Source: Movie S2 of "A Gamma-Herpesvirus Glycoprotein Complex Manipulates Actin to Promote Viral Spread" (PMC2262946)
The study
The authors use fixed-cell staining, electron microscopy, viral mutants and live confocal imaging to ask how the virus affects the surface of infected cells and how this relates to its spread between cells.

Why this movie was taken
It is part of the basic description of living infected cells. BHK-21 fibroblasts were infected (1 p.f.u./cell, 16 h) with virus carrying eGFP-tagged gM, a glycoprotein abundant in virions, so that individual tagged virions can be detected; gM-eGFP also labels vesicles and, more weakly, plasma membrane. This is a closer view of the culture in Movie S1, centred on a large cellular process and the fine membrane extensions ("fronds") around it. Top panel: gM-eGFP (green). Bottom panel: phase contrast of the same field. There are 76 frames, about 6.5 s apart, with the printed clock running from 0 to 489 s. Scale bar 20 µm.

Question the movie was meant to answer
How are the gM-eGFP signal and the surface of an infected cell arranged, and what, if anything, changes over several minutes?

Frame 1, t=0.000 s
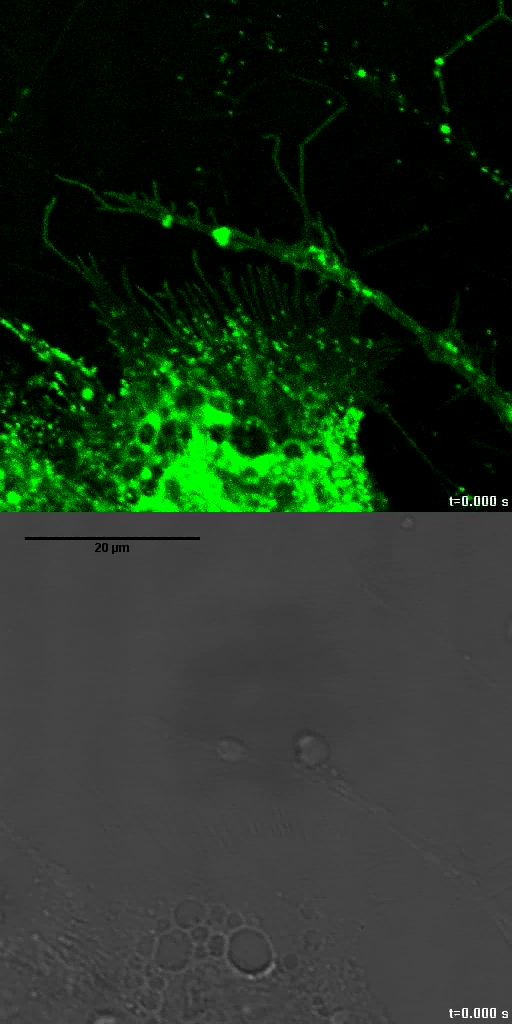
This infected BHK-21 fibroblast is, at 16 h, well into making virus, and its gM is spread along the whole secretory route. In herpesviruses generally, capsids leave the nucleus and bud into Golgi- or endosome-derived vesicles carrying glycoproteins such as gM; those vesicles then travel, largely on microtubules, and fuse with the plasma membrane to release virions. gM-eGFP therefore marks virions, transport vesicles and, weakly, the cell surface.

Here gM is most concentrated in the cell body, packed around large vacuoles that phase contrast also shows; their dark interiors and labelled rims suggest gM in or close against their membranes. Puncta thin out toward the margin, where the cell extends a row of roughly parallel, faintly labelled fronds, probably actin-supported like filopodia or retraction fibres. A thick process runs past the frond tips carrying bright clusters and side branches; the wider view of this culture (Movie S1) shows it widening, away from its frayed tip, into another labelled cell. Beyond it, thin, kinked filaments bear spots that could be virions on membrane or on the substrate.

One frame cannot separate virions from vesicles, or inside from surface. The movie will test whether puncta travel, reach the fronds or leave, and whether the fronds grow, bend or retract over eight minutes.

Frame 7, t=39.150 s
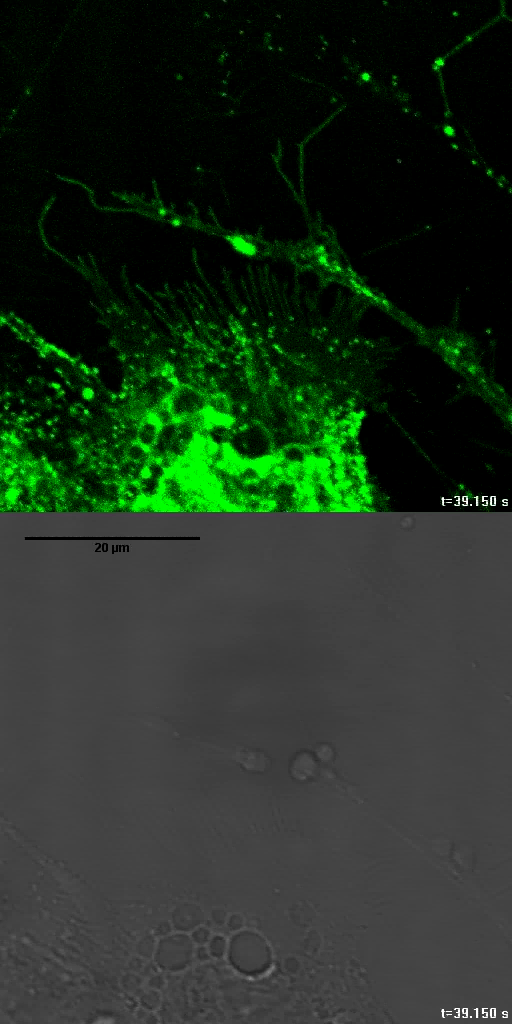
The thick process is the most active structure here, and its surface and contents are being remodelled within seconds. Rounded bulges visible in phase contrast appear, change and vanish along it between successive scans. Only some coincide with strong gM, so most are probably membrane blebs, pushed out where actomyosin contraction loosens the cortex; swellings passing in and out of focus are an alternative.

The largest gM cluster, which sits in one such bulge, moves about 2.5 µm away from the frayed tip, mostly in the last 15 to 20 s, and stretches along the process. That is slow for a single motor-driven vesicle, so a packed group of vesicles or virions, or a bulge carrying them, is likelier. The process's side branches sway slightly.

The fronds, by contrast, keep their spacing and length, which suggests anchored or stably supported protrusions. Puncta behind them rearrange too much between scans to follow individually, and none clearly enters a frond.

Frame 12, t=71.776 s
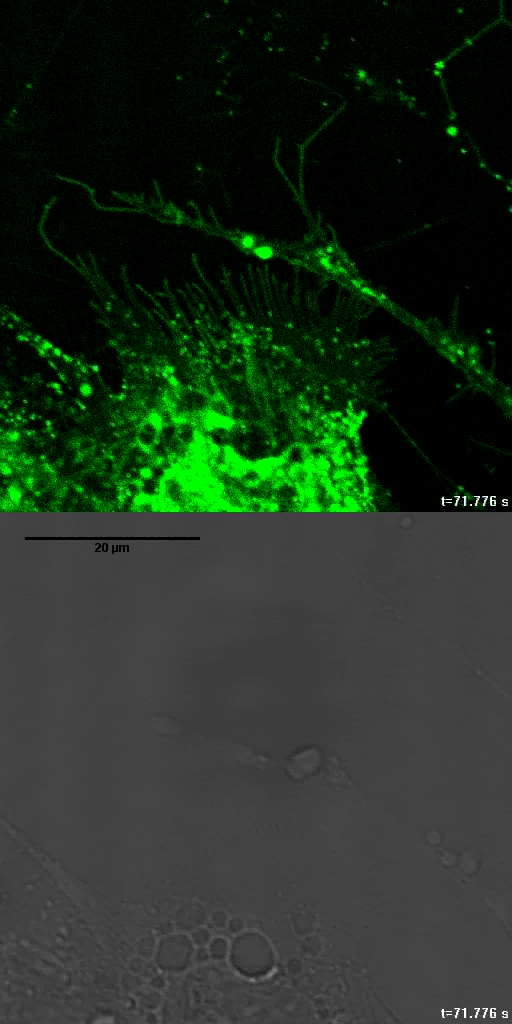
The gM-rich cargo in the thick process splits in two while the cell's frond-bearing margin stays put. The large cluster elongates along the process, then by 65 s resolves into a bigger leading body and a smaller trailing one about 2 µm apart. The leading body has advanced about 2.5 µm, again away from the frayed tip, while the trailing one has barely moved. Both then nearly stop. This favours at least two separable groups of vesicles or virions over a single unit, but motor transport and squeezing by the contracting process would look alike here.

The phase-contrast bulge around the cluster shrinks into smaller beads as others nearby merge, flatten or reappear, and much farther along the process round swellings about 3 µm wide also come and go from scan to scan. That fits continued blebbing at more than one place. One punctum nearer the tip fades at the end, perhaps by leaving focus, so it is not evidence of release.

The fronds keep their length and spacing. Puncta crowd up to their bases, but none clearly travels into one. The vacuoles also persist.

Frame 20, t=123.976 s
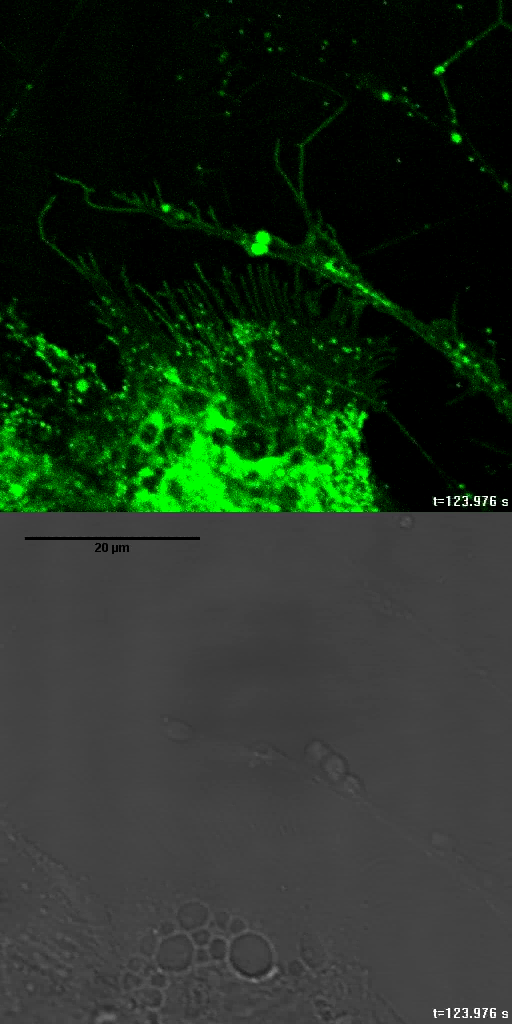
The thick process keeps reshaping, but its bright cargo stops advancing. The two gM-rich bodies draw together, then swing from lying along the process to lying across it by 98 s and stay there, 1–2 µm apart, one at the process's edge. This weakens simple transport along a microtubule and favours bodies tethered together and turned by local deformation, though one sliding past the other is possible. Ahead of them, the large bulge breaks into beads, and near the side branches a smooth, round swelling about 3 µm wide stands out at 111–117 s, as expected of a bleb. A punctum brightens again near the frayed tip, supporting focus change over release.

Where the fringe meets the process, a faint web of membrane resolves from about 90 s into a few separate fronds bridging the gap. The web probably thins or pulls back between its ribs, although refocusing could sharpen it. From 104 s a dim gM punctum sits on one of these bridging fronds, clear of the crowded cytoplasm behind. It is the first cargo seen on a frond here.

A spot on a distant filament shifts about 3 µm within 13 s, then slows; it could instead be a second spot coming into focus. The main row of fronds and the vacuoles keep their arrangement.

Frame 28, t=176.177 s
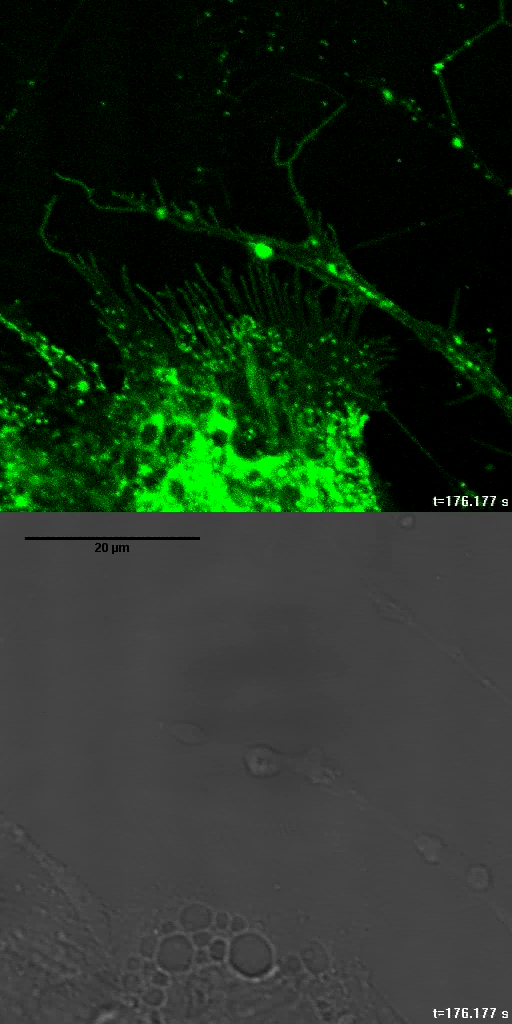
The thick process continues to bleb, and its two gM-rich bodies come back together. They stay distinct through about 157 s, but by 163–170 s only one compact body, about 2 µm across, remains inside a rounded phase-contrast bulge that swelled around it. Tethered vesicle groups drawn into one bulge would look like this, as would one body rotating behind the other or leaving focus, so fusion is not shown. The large swelling beside them flattens before theirs grows, and two others stand out farther along, as expected if cortical contraction pushes cytoplasm from one weak spot to another.

The paired side branches, which had forked about 5 µm from the process, share a longer stem after about 144–163 s, moving their fork outward by about 4 µm. Probably they adhered and zipped together, showing that these extensions are flexible and sticky.

On the bridging frond, the dim gM punctum creeps about 1 µm from the cell margin toward the process. That shows cargo can move outward on a frond, although not whether it is a virion, or inside or on the membrane. The main row stays anchored. Puncta regroup behind it, including into a small ring near the frond bases, possibly around a vesicle.

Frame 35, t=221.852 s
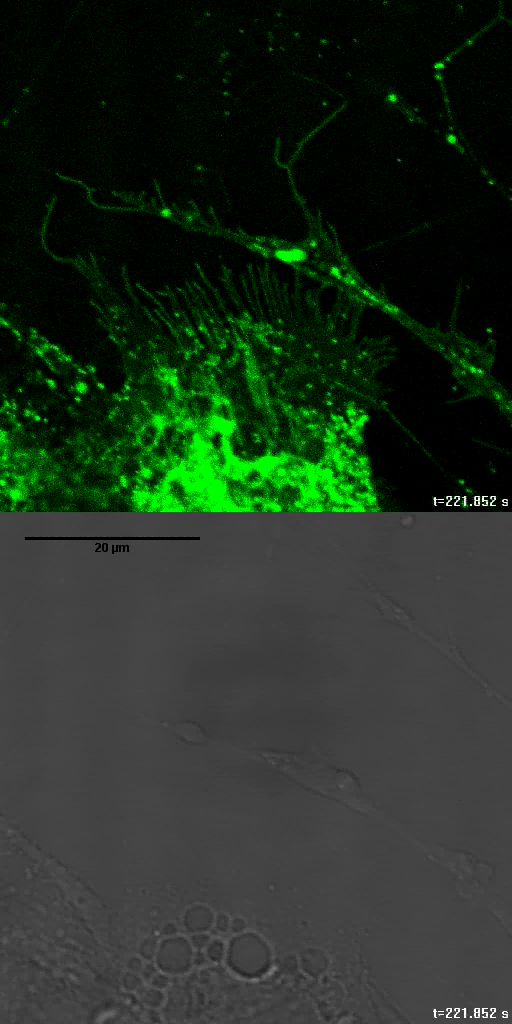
The gM-rich cargo in the thick process starts moving again, and its shape follows the process around it. The compact body moves steadily away from the frayed tip, toward the cell body that Movie S1 shows at that end, about 3 µm in 45 s. It stays round until about 196 s, then draws out along the process to roughly 3 µm long. Over the same period its rounded phase-contrast bulge merges with neighbouring beads into a long spindle. That suggests soft, packed vesicles or virions squeezed and carried by local contraction and cytoplasmic flow, although slow motor pulling may contribute. A lens-shaped swelling near the tip has also slid 2–3 µm the same way since 72 s, so the process is shifting its contents inward, not one cargo alone.

Farther along, two swellings give way to one, which then collapses into an irregular patch, so local blebs still form and retract within tens of seconds.

On the bridging frond, the gM punctum reaches its farthest point at about 183–196 s, some 2 µm from where it was first seen, then turns back toward its own cell. Two-way movement argues against simple outward delivery. The ring of puncta near the frond bases breaks up by about 196 s, the side branches stay joined, and the main fronds persist.

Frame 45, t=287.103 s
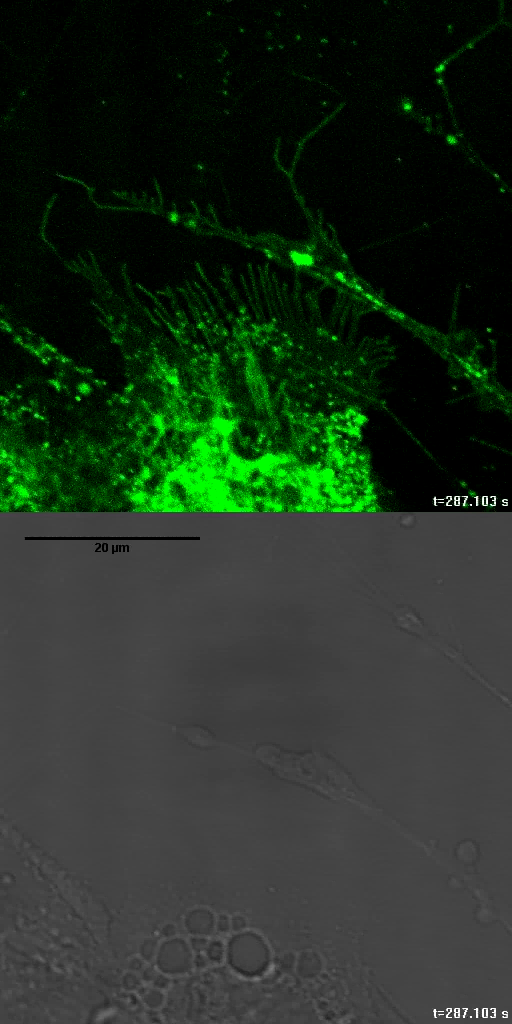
The thick process reveals that its cargo is still two bodies. The elongated gM mass shows two lobes by about 235 s, then they tilt and pack together again by 267 s. This argues that they never fused at 170 s. Net advance away from the frayed tip is only about 1 µm, so local deformation still explains their motion better than sustained motor transport.

Farther along, a round bleb appears between 228 and 235 s, grows to about 4 µm by 248 s and is gone one scan later; by 287 s another has swollen at nearly the same place. Repeated failure at one stretch suggests a weak cortex. Yet blebs elsewhere typically take 1–2 minutes to retract as a new cortex contracts (PMC4632591), so this swelling probably emptied along the process or moved out of focus instead.

On the distant filament, a bright spot creeps about 2 µm together with a phase-contrast bulge. I had suggested these spots could be virions on the substrate; this one at least is carried by a swelling in a cell process.

In the cell body, gM rims around several vacuoles give way to streaks pointing at the margin, while the vacuoles sharpen in phase contrast. The vacuoles have therefore not dissolved; a slowly shifting focal plane is likelier. The main fronds stay fixed, and the punctum on the bridging frond turns back and forth within about 2 µm.

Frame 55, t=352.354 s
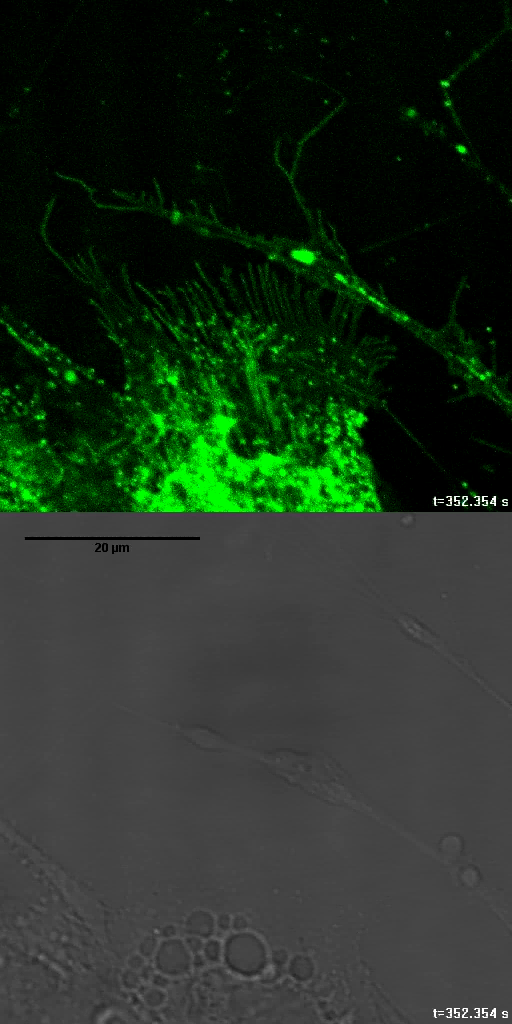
The bridging frond carries its dim gM punctum outward again, about 2 µm from near the cell margin between 294 and 346 s. That is 2–3 µm/min, slow for a microtubule motor and within the 1–5 µm/min of actin flow in other cells (PMC2518865); but actin normally flows back toward the cell, so the outward run needs another force, such as a motor or membrane movement. It stops short of the process.

The thick process keeps blebbing, but its main gM cargo stalls. Farther along, neighbouring rounded swellings stand out at 300 s, shrink by about 320 s and are rounded again by 352 s, about 4 µm apart, supporting repeated local cortical failure across a patch of membrane. The gM mass packs into an oval about 3 µm long; its two bodies can no longer be told apart, though that doesn't show fusion. The side branches have unzipped about 1.5 µm since 222 s, so their adhesion is reversible.

On the distant filament, a bulge flattens and its gM spot dims, strengthening their link, although both may be leaving focus. Another spot advances about 1.5 µm by 320 s.

In the neighbouring extension beside the fronds, a round gM body about 1.5 µm wide sits still until about 333 s, then moves some 2 µm outward by 352 s. It is too large for one virion; stop-and-go transport of a large vesicle or cluster is plausible. The main fronds remain fixed.

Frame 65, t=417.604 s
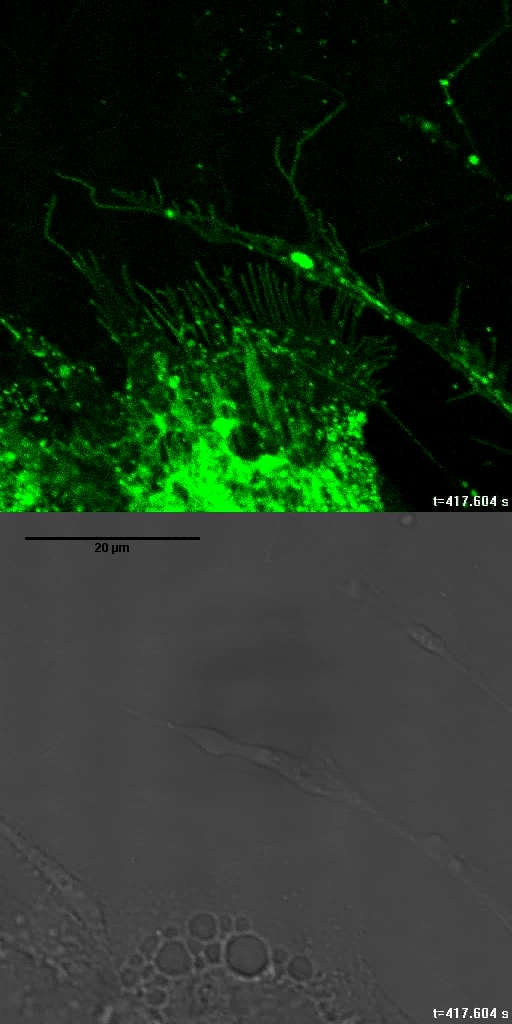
The fringe now shows cargo on two of its fronds. In the main row, a gM punctum moves about 1 µm up a frond by 385–392 s and then drifts back toward the base, while the punctum on the bridging frond also ends nearer its cell. Excursions that reverse look like entry and return rather than release. From about 405 s, brighter gM enters the outermost bridging frond from its thick-process end, so membrane or cargo can come onto a frond from the neighbouring process too.

The thick process keeps blebbing while its main gM cargo stays put. At the weak stretch, the two swellings shrink by about 372 s, one rounds up by 378–385 s, a pair is visible at 392 s, and all have flattened by 418 s. Between the tip swelling and the cargo, a new bump forms at 365–372 s and persists for about 40 s before smoothing out. Meanwhile the tip swelling slides another 1 µm toward the cargo. A punctum near the frayed tip shifts about 1 µm back toward the tip, so contents aren't swept along uniformly.

On the distant filament, a dim gM spot and its bulge creep about 2 µm together, so the earlier flattening was probably at least partly focus. A brighter spot ahead moves about 1.5–2 µm after 385 s. The large gM body beside the fronds stalls after about 1 µm. The gM-poor hole over the largest vacuole, present from the start, remains.

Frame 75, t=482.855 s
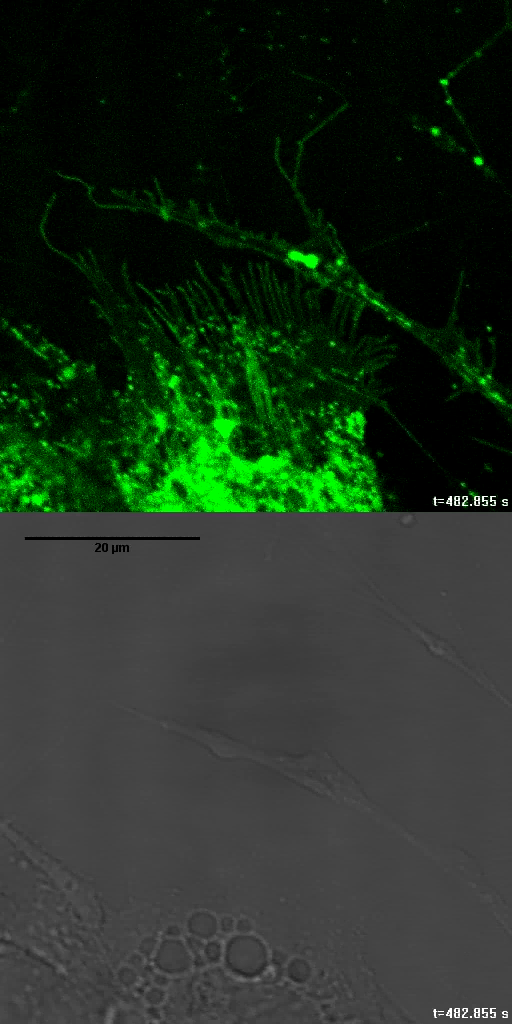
The outermost bridging frond fills with gM from its thick-process end. The bright stretch lengthens to about 3–4 µm from the process by about 450 s, then holds without reaching the cell margin, while neighbouring fronds stay faint. gM-rich membrane or packed small vesicles spreading along the frond would look like this; so would the frond thickening or settling into focus. The punctum on the neighbouring bridging frond returns to near the cell margin by 437 s and is then lost among the signal there.

The thick process quietens while its cargo shows again that it is two bodies. The oval gM mass tilts and stretches until about 470 s, then resolves by 482 s into two lobes along the process, about 1.8 µm apart. The bodies therefore stayed distinct while packed together, probably tethered. A small swelling remains at the weak stretch at 450 s, but no rounded bleb stands out at the end; the cortex may have resealed, or blebs above the plane may now be missed.

On the distant filament, the bulge slims while its diffuse gM condenses into a bright spot and advances about 1 µm, consistent with cytoplasm draining around packed cargo, though focus may contribute.

A long extension from the cell's frond-bearing edge swings from sharply kinked to smoothly bowed, as it has before, so it is probably slack rather than newly detached. The main fronds stay fixed, and no release is seen.

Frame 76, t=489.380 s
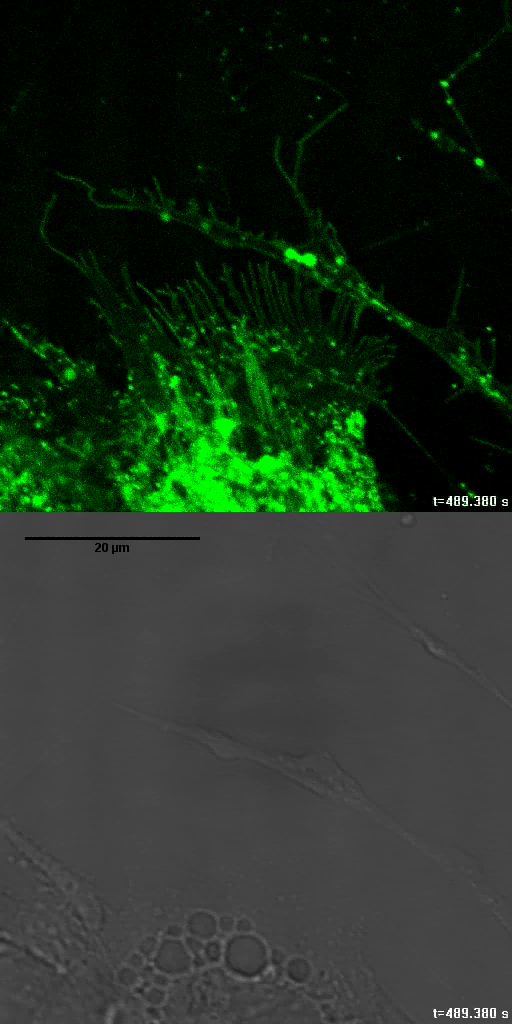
The infected cell barely changes in this last scan, 6.5 s later, so its slow structures are stable on a timescale at which its small puncta reshuffle. In the thick process, the two gM-rich bodies stay distinct but joined by a narrow bridge of signal, about 2 µm apart. The pair shifts by less than 0.5 µm toward the frayed tip, too little to call transport. No rounded bleb reappears at the weak stretch, so the quiet phase holds for now. The outermost bridging frond keeps its gM-rich stretch next to the process.

The main fronds and vacuoles keep their arrangement, while puncta near the frond bases change pattern again. Over eight minutes, then, the cell held a fixed fringe of weakly gM-labelled membrane, probably actin-supported, in front of mobile gM-bearing vesicles or virions. A few of these ventured about 1–2 µm along fronds and came back, while the nearby process blebbed and drew its contents away from its tip in fits and starts. Virions may still leave by the fronds, but no punctum was seen to cross one completely or to be released.

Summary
This infected fibroblast holds much of its gM around vacuoles in the cell body. Smaller vesicles or virions fill the cytoplasm behind a fringe of weakly labelled membrane fronds. The main row of fronds, probably actin-supported, keeps its spacing and approximate length from 0 to 489 s, while puncta behind it reshuffle between scans. Where the fringe meets a neighbouring thick process, a faint web resolves from about 90 s into a few bridging fronds. A dim gM punctum shuttles about 2 µm back and forth on one from 104 to 437 s, and another makes a similar return trip in the main row near 392 s. From about 405 s, gM spreads 3–4 µm onto the outermost bridging frond from the process side.

The thick process belongs to another cell, as the wider Movie S1 shows, and is far more active. Rounded swellings, probably blebs, come and go at one distant stretch from 7 to about 405 s, and near the side branches mainly before 200 s. Its contents slide away from the frayed tip: a swelling by about 7 µm after 72 s, most trackable small puncta by a few µm or less, and the largest gM cargo by about 9 µm, mostly before 222 s. That cargo repeatedly packs together and separates into two bodies. Side branches zip along a shared stem by 163–170 s and partly unzip later. Bodies on the distant filament also advance, at least one with its phase-contrast bulge.

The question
The movie answers this partly. The arrangement is clear throughout: the fronds carry a weak, continuous gM signal, as expected of plasma membrane, with bright puncta and vacuole-associated gM behind them. Comparing 0, 222 and 489 s shows that the main fringe persists while gM around it rearranges. Change is clearest in the thick process and in the fronds that bridge to it.

Puncta do move along fronds, outward and back, but none was seen crossing one completely or leaving. With one slowly shifting optical plane and 6.5 s intervals, virions can't be told from vesicles, inside from surface, or release from loss of focus.

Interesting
1. A punctum reverses repeatedly on a bridging frond, at about 2–3 µm/min in its clearest run. That is within the range of actin flow in other cells (PMC2518865), but actin flow alone would not explain outward runs. I am fairly confident of the movement, less that one particle is followed throughout, and cannot tell if it is a virion. Test with a tagged capsid, a surface-only or pH-sensitive gM label, and actin or microtubule inhibitors.

2. The thick process blebs at one stretch for most of the movie while its contents slide toward its own cell, perhaps because it is contracting or retracting. I am confident of the recurrence and direction, less of the cause; some blebs vanish within one scan, and infection may not be responsible. Test with uninfected controls, live actin and membrane labels, z-stacks, and myosin or ROCK inhibition.

3. Behind the fronds, gM streaks pointing toward the margin strengthen gradually, mostly between 124 and 330 s, as gM rims around vacuoles fade. The vacuoles themselves sharpen in phase contrast, so a drifting focal plane probably explains much of this. The streaks could be vesicles aligned on microtubules, tubular carriers or surface ridges. Test with a tubulin label, a surface-only stain and z-stacks.

